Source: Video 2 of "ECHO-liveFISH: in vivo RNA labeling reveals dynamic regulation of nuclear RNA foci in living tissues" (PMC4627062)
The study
The authors deliver fluorescent oligonucleotide probes into living mice and chicks by electroporation to label unmodified RNA in the nucleus. The probes carry thiazole orange dyes and become bright when they hybridise to their target.

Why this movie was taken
It follows labelled RNA in cerebellar granule cells in living brain tissue. Probes were electroporated into the cerebellum of ICR mouse pups (P7–9), and acute slices were kept at 37°C for confocal imaging. No drug treatment is mentioned for this movie. The single grey channel is probe fluorescence, most likely D514-(U)22, which reports poly(A) RNA, known to concentrate at nuclear speckles; only some cells take up probe. One panel, one frame per minute, clock 0 to 39 min. No scale bar.

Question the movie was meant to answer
How do the position and fluorescence of individual labelled nuclear RNA foci behave over time in living brain tissue?

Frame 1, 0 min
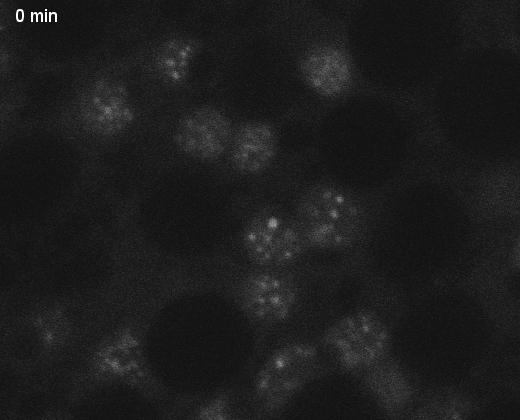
These granule cells in a young mouse cerebellum carry a probe that brightens when it hybridises to nuclear RNA, and the round, compact foci are probably nucleoli holding 28S ribosomal RNA. The frames do not name the target. A companion recording that is probably the study's poly(A) movie shows broad, connected patches, as nuclear speckles would, whereas these nuclei look more like another companion with a few compact dots. U3 snoRNA, also nucleolar, or speckles remain possible. In other cells, ribosomal RNA is made and assembled in nucleoli and creeps outward at about 1 Å/s, far more slowly than nucleolar proteins exchange (PMC11089468), while chromatin is predicted to slow the merging of neighbouring nucleoli (PMC8613291). The movie tests whether foci in living tissue stay put, wander, fuse, or gain and lose RNA.

At the start, about a dozen nuclei hold probe, and most combine a dim nucleoplasmic pool with several foci, more than the two to five nucleoli often quoted for a nucleus. The cells differ: two neighbouring nuclei near the centre carry compact, intense foci, one especially bright, whereas another nucleus glows almost evenly. Uneven probe uptake, different RNA organisation or section depth could explain this. The large, round unlabelled areas, roughly 1.5 to 2 times as wide as a labelled nucleus, may be bigger cell bodies, possibly Purkinje neurons.

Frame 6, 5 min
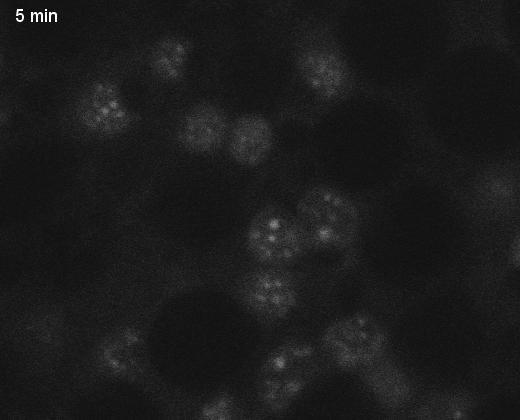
The labelled RNA foci mostly hold their places within the nuclei over these five minutes, as expected of nucleoli, or of speckles, held by the surrounding chromatin. The large focus in the left nucleus of the central pair and the brightest one in the elongated nucleus at the lower edge persist in nearly the same positions, and I see no clear fusion or splitting.

Intensities do shift gradually. In the left nucleus a focus beneath the large one brightens while one near the edge fades; in its neighbour the upper foci dim as a lower one strengthens. Ribosomal RNA moves too slowly inside nucleoli elsewhere to refill one focus from another within minutes, and opposite changes across unrelated nuclei fit better with the slice drifting slowly in depth, bringing different foci into the optical section. One nucleus of the upper pair loses its foci to an even glow, and a faint nucleus at lower left nearly vanishes.

The nucleus that earlier glowed evenly now shows discrete foci, so section depth probably explains its smooth look better than a different RNA organisation.

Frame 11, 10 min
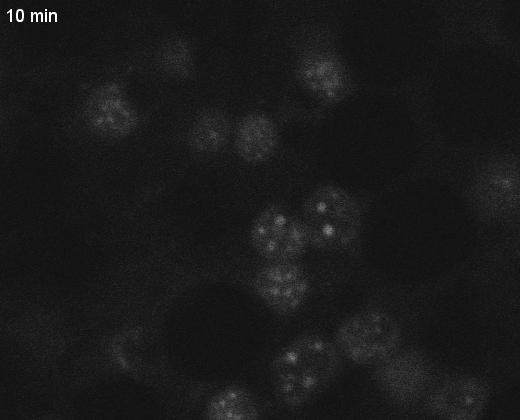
The larger RNA foci keep their arrangement inside the nuclei while the tissue around them shifts. In the right-hand nucleus of the central pair, a second bright focus appears within one minute, by 6 min, and then stays at a nearly constant distance from the large one, as expected if chromatin holds both in place.

The new focus could reflect local RNA gathering, but in that same minute its neighbour loses the focus beneath its brightest one, so a small step in depth explains both more simply. The tissue also probably tilts: nuclei at upper left and lower left blur or fade, while those along the lower edge become clearer. The lower nuclei also drift sideways more than the upper ones, so the slice is deforming slightly.

In the elongated lower nucleus, a streak of signal separates into two close spots, then looks like one compact focus by 10 min. If these are nucleoli, fusion is unlikely, because merging nucleoli in human cells take hours to round up (PMC6879204); one spot leaving the optical section would look the same.

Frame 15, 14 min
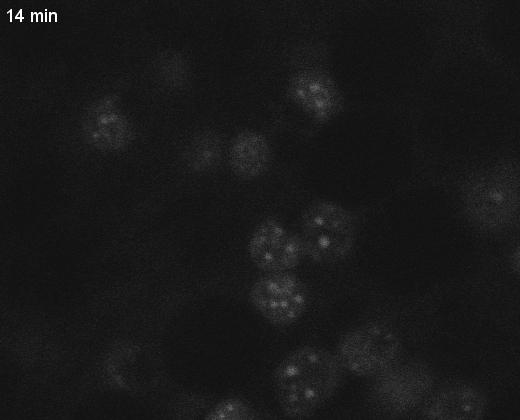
The RNA foci still behave as long-lived bodies held within their nuclei, while the slice keeps moving around them. All the nuclei shift the same way, the upper ones somewhat further than the lower, so the tissue is probably still deforming. In the elongated lower nucleus, which now looks larger and rounder, the main foci keep their arrangement despite this movement.

In the left nucleus of the central pair, the brightest upper focus fades over several minutes as one at its side becomes compact and distinct. RNA could be leaving one focus and entering another, but the changes elsewhere favour a depth shift. By 12 min the uppermost bright nucleus resolves three clear foci, and the right-hand nucleus's two foci lie about a tenth closer together. A small tilt or compression would explain that approach without active motion, and the two foci do not merge.

Several faint nuclei dim further. Bleaching may contribute, but the foci that sharpen elsewhere show it cannot be the whole cause.

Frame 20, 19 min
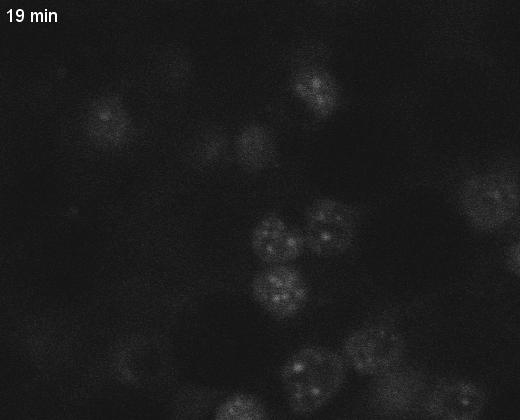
The RNA foci fade without wandering. In the right-hand nucleus of the central pair, the upper focus stays at a nearly constant distance from the large one through 17 min, then becomes very faint by 19 min, when the large focus also looks dimmer. The approach noted earlier therefore barely continued, and nothing suggests that the faded focus merged.

Other nuclei change at the same time: the upper-left one goes from several foci to one, and the smooth small nucleus near it blurs. At the lower edge, the large nucleus, elongated at the start, keeps its two main foci while a third fades, and the far-right nucleus shows a broader area of nucleoplasm. Such mixed changes still favour a shift in section depth over RNA leaving the foci, with bleaching probably adding to the general dimming.

The nuclei jitter together from minute to minute, so the tissue, not the foci, is moving. In the nucleus just below the central pair, the lower row of foci becomes harder to separate by 19 min; a single soft frame cannot establish fusion.

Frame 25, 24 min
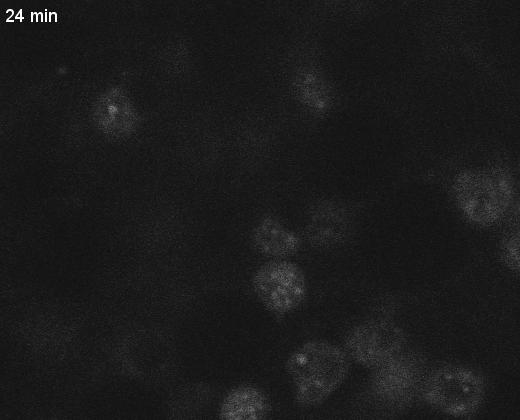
The right-hand nucleus of the central pair is probably leaving the optical section, rather than its main RNA focus dissolving. The large focus weakens minute by minute and is lost by about 23 min, but the nucleoplasm fades with it. RNA released from the focus into the nucleus would probably have kept the nucleoplasm bright or raised it.

Other nuclei fare differently although the whole image is now being brightened, which partly hides bleaching. Allowing for that, the right-hand nucleus loses nearly half of its nucleoplasmic signal while the upper-left and far-right ones hold theirs, so bleaching alone cannot explain the losses. The upper-left nucleus gains a sharper focus from 21 min, and the far-right one shows darker patches with foci beside them. The small smooth nuclei disappear, and the uppermost bright nucleus dims.

The large lower nucleus keeps its upper focus in place while its lower ones fade. In the nucleus just below the central pair, now rounder in section, separate lower foci are clear again from 20 min, which argues against fusion at 19 min. I see no focus travel across its nucleus.

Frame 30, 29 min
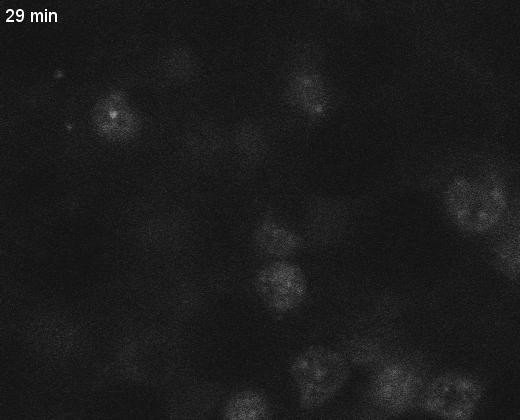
The RNA foci still look long-lived and confined, with nuclei passing through the optical section at different depths. In the upper-left nucleus, one compact focus stays in nearly the same place through all five minutes while the nucleoplasm around it holds. A focus can therefore keep its RNA and position while others in the field fade.

The large lower nucleus shows the most telling change. Its upper focus weakens from about 26 min, and a more central spot becomes clear by 28 min. This could look like a focus moving inward, but both spots are visible together at 28 and 29 min and the upper one has not moved, so the central one is probably a different body coming into view.

The far-right nucleus resolves several foci, and a blurred lower nucleus brightens as its neighbour fades. The rounded nucleus below the central pair blurs into fine grain. The right-hand nucleus of the pair is now almost gone, nucleoplasm included, supporting its departure from the section.

Outside the nuclei, a small speck lies beside the upper-left nucleus, and a second shows near it at 26 and 29 min. They could be probe in vesicles or in another cell.

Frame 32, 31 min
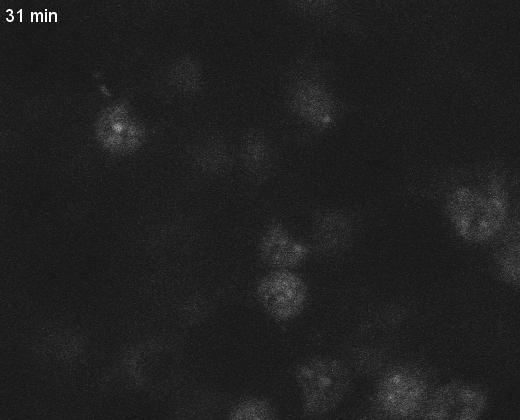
The nuclear RNA foci remain confined as the tissue carries every nucleus the same way in one step at 30 min. The upper-left nucleus keeps its main focus in nearly the same place through this shift, and the uppermost bright nucleus keeps its edge focus while an upper patch fades.

In the left nucleus of the central pair, two foci emerge from fine grain at 30 min, and the one near its edge stands out at 31. Its right-hand neighbour looks slightly brighter, but only in step with the whole image and its noise, so it has not regained RNA signal and gives no new evidence about where its foci went. In the large lower nucleus, the central spot outshines the upper focus, which is almost lost at 31 min.

Outside the nuclei, the two small specks near the upper-left nucleus seem to approach each other and shift several times further than it does, although one-minute gaps leave their identity uncertain. They are possibly probe in vesicles or a motile cell, and their mobility contrasts with the nuclear foci.

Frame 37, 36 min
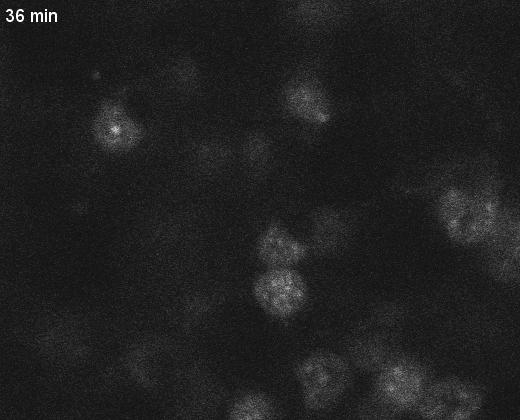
The granule cell nuclei still retain labelled RNA in discrete foci, but the general rise in brightness by 36 min does not mean they regained it: the background noise rises with it, as a display or detector change would produce, and with that allowed for most nuclei are level or dimmer. The uppermost bright nucleus is the exception. Its nucleoplasm rises against its neighbours' at 33 to 34 min around the edge focus and then falls back, probably a brief change in depth.

The upper-left nucleus keeps one compact focus, which now sits a little nearer the middle of the nuclear outline than at 31 min. A small rotation or tilt of the nucleus could do this as well as movement of the focus.

In the left nucleus of the central pair, inner foci sharpen around 33–34 min and then soften while the edge focus persists. In the large lower nucleus, the upper and central spots trade prominence but stay apart, which again fits separate bodies.

Of the two extranuclear specks, the upper one now nearly keeps its place relative to the upper-left nucleus. A second lies beside the nucleus at 32 and 34 min and is seen only intermittently, so it may not be one object.

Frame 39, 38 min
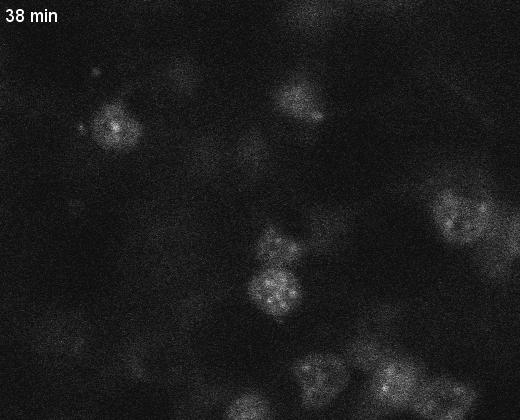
The granule cell nuclei still hold RNA in discrete, confined foci near the end of the recording. The nuclei look brighter and the foci in the rounded central nucleus look crisper by 38 min, but image contrast and noise are rising together and its foci stand out from the nucleoplasm no more than they did at 36 min. Nothing here shows RNA condensing or being gained. Two of these foci, already visible at 37 min, keep their places.

The far-right nucleus keeps its foci at similar contrast, and the bright lower-right nucleus keeps the two foci it already had. The large lower nucleus shows the one clear change: its upper focus regains prominence in its usual place as the central spot weakens, supporting separate bodies passing through the section. The upper-left nucleus keeps its main focus, slightly dimmer.

Outside the nuclei, one speck reappears beside the upper-left nucleus and changes position relative to it within a minute, while the upper speck nearly keeps its place. If it is a single object, its mobility is unlike that of the nuclear foci.

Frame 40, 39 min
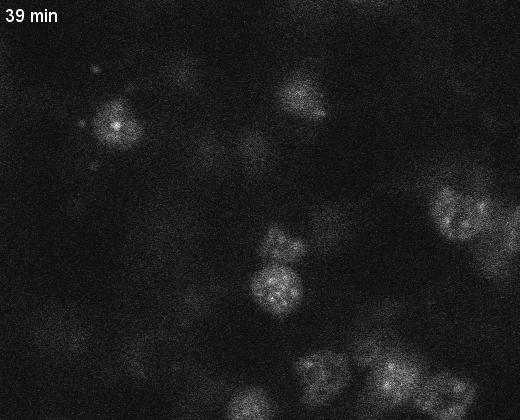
The granule cells end the recording with labelled RNA still gathered in confined nuclear foci, and this last minute brings only small changes. The upper-left nucleus keeps its main focus in place as the tissue shifts a little, and the far-right, large lower and bright lower-right nuclei also keep their recognisable foci. In the rounded central nucleus the foci stand out about as much as a minute earlier. The nuclei look brighter again, but the noise has grown as well, so this is not a gain of RNA.

Over 39 minutes, the foci that could be followed stayed in or near their places, with no convincing fusion or splitting. The upper focus of the large lower nucleus fades and returns at the same spot. Two foci shift slowly relative to their nuclear outlines from about the middle of the recording: the upper-left one moves inward by about a sixth of the nuclear diameter, and the uppermost nucleus's focus comes to lie further out. Tilting nuclei could cause both. This fits nucleoli held by chromatin. In a drifting slice, one optical section cannot separate RNA turnover from depth changes and bleaching, and steady foci could hide slow replacement of the RNA inside them.

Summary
Granule cells in a young mouse cerebellum carry a probe that brightens on hybridising to nuclear RNA. The target is not certain. The compact, round foci are probably nucleoli holding 28S ribosomal RNA, because a companion recording that is probably the poly(A) one shows broader, connected patches. U3 snoRNA or poly(A) speckles are not excluded. Labelled nuclei combine a diffuse pool with discrete foci from 0 to 39 min.

Followed foci stay in or near their places while the slice drifts and deforms. In the right-hand nucleus of the central pair, a second focus appears by 6 min and stays near the large one until 17 min. The large focus is lost by about 23 min as the nucleoplasm also fades, so the nucleus probably left the optical section. The upper-left nucleus goes from several foci to one by 19 min and keeps one compact focus to the end. In the rounded nucleus below the pair, foci are clearest in the first 20 min and then partly blur into grain. Signal falls early through bleaching and depth drift; the later brightening comes with rising noise, so it does not show RNA returning. I see no convincing fusion or splitting.

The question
The movie answers this partly. For position, the evidence is good over minutes. The upper focus of the large lower nucleus fades and returns at the same spot between 16 and 39 min, and its central spot, visible with it at 28–29 min, is probably a separate body. The two foci of the right-hand nucleus draw only about a sixth closer from 6 to 17 min. The upper-left focus shifts about a sixth of a nuclear diameter inward from about 16 to 36 min, and the uppermost nucleus's focus shifts outward; nuclear tilt could explain both, but slow real movement is possible.

For fluorescence, foci brighten, fade and reappear, but usually alongside changes in their nucleoplasm or opposite changes in other nuclei. In other cells nucleolar RNA recovers only over tens of minutes (PMC11089468), so changes within a minute or two fit depth shifts better than RNA exchange if these are nucleoli. One optical section in drifting, bleaching tissue, with changing image brightness, cannot measure slower gain or loss.

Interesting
1. Neighbouring nuclei show different numbers of foci: at 39 min the upper-left nucleus has one dominant focus, the rounded central one several small ones. In Purkinje cells nucleoli become fewer after birth (PMC11294835), so maturation is possible here. Confidence is low, because the upper-left nucleus itself showed several foci before 15 min, so section depth matters. Z-stacks with a nucleolar marker (fibrillarin), a speckle marker (SRSF2) and a maturation marker would test this and settle what the foci are.

2. The far-right nucleus, and one at the lower right corner at 22–29 min, have dark patches with foci at their borders. These could be heterochromatin clusters, which surround nucleoli in Drosophila (PMC12717012), or nucleoli if the probe instead reports poly(A) RNA. I am fairly confident that target or probe is sparse there, but unsure which structure it is. A DNA dye and a nucleolar marker would tell.

3. Small specks lie outside the upper-left nucleus: one visible by about 20 min shifts markedly at 29–31 min, and one or more others appear from 26 min. They could be probe in endosomes or in a motile cell such as a microglial cell. Confidence is low, since identity between frames is uncertain. Faster volumetric imaging with endosomal and microglial markers, plus a non-targeting probe, would help.

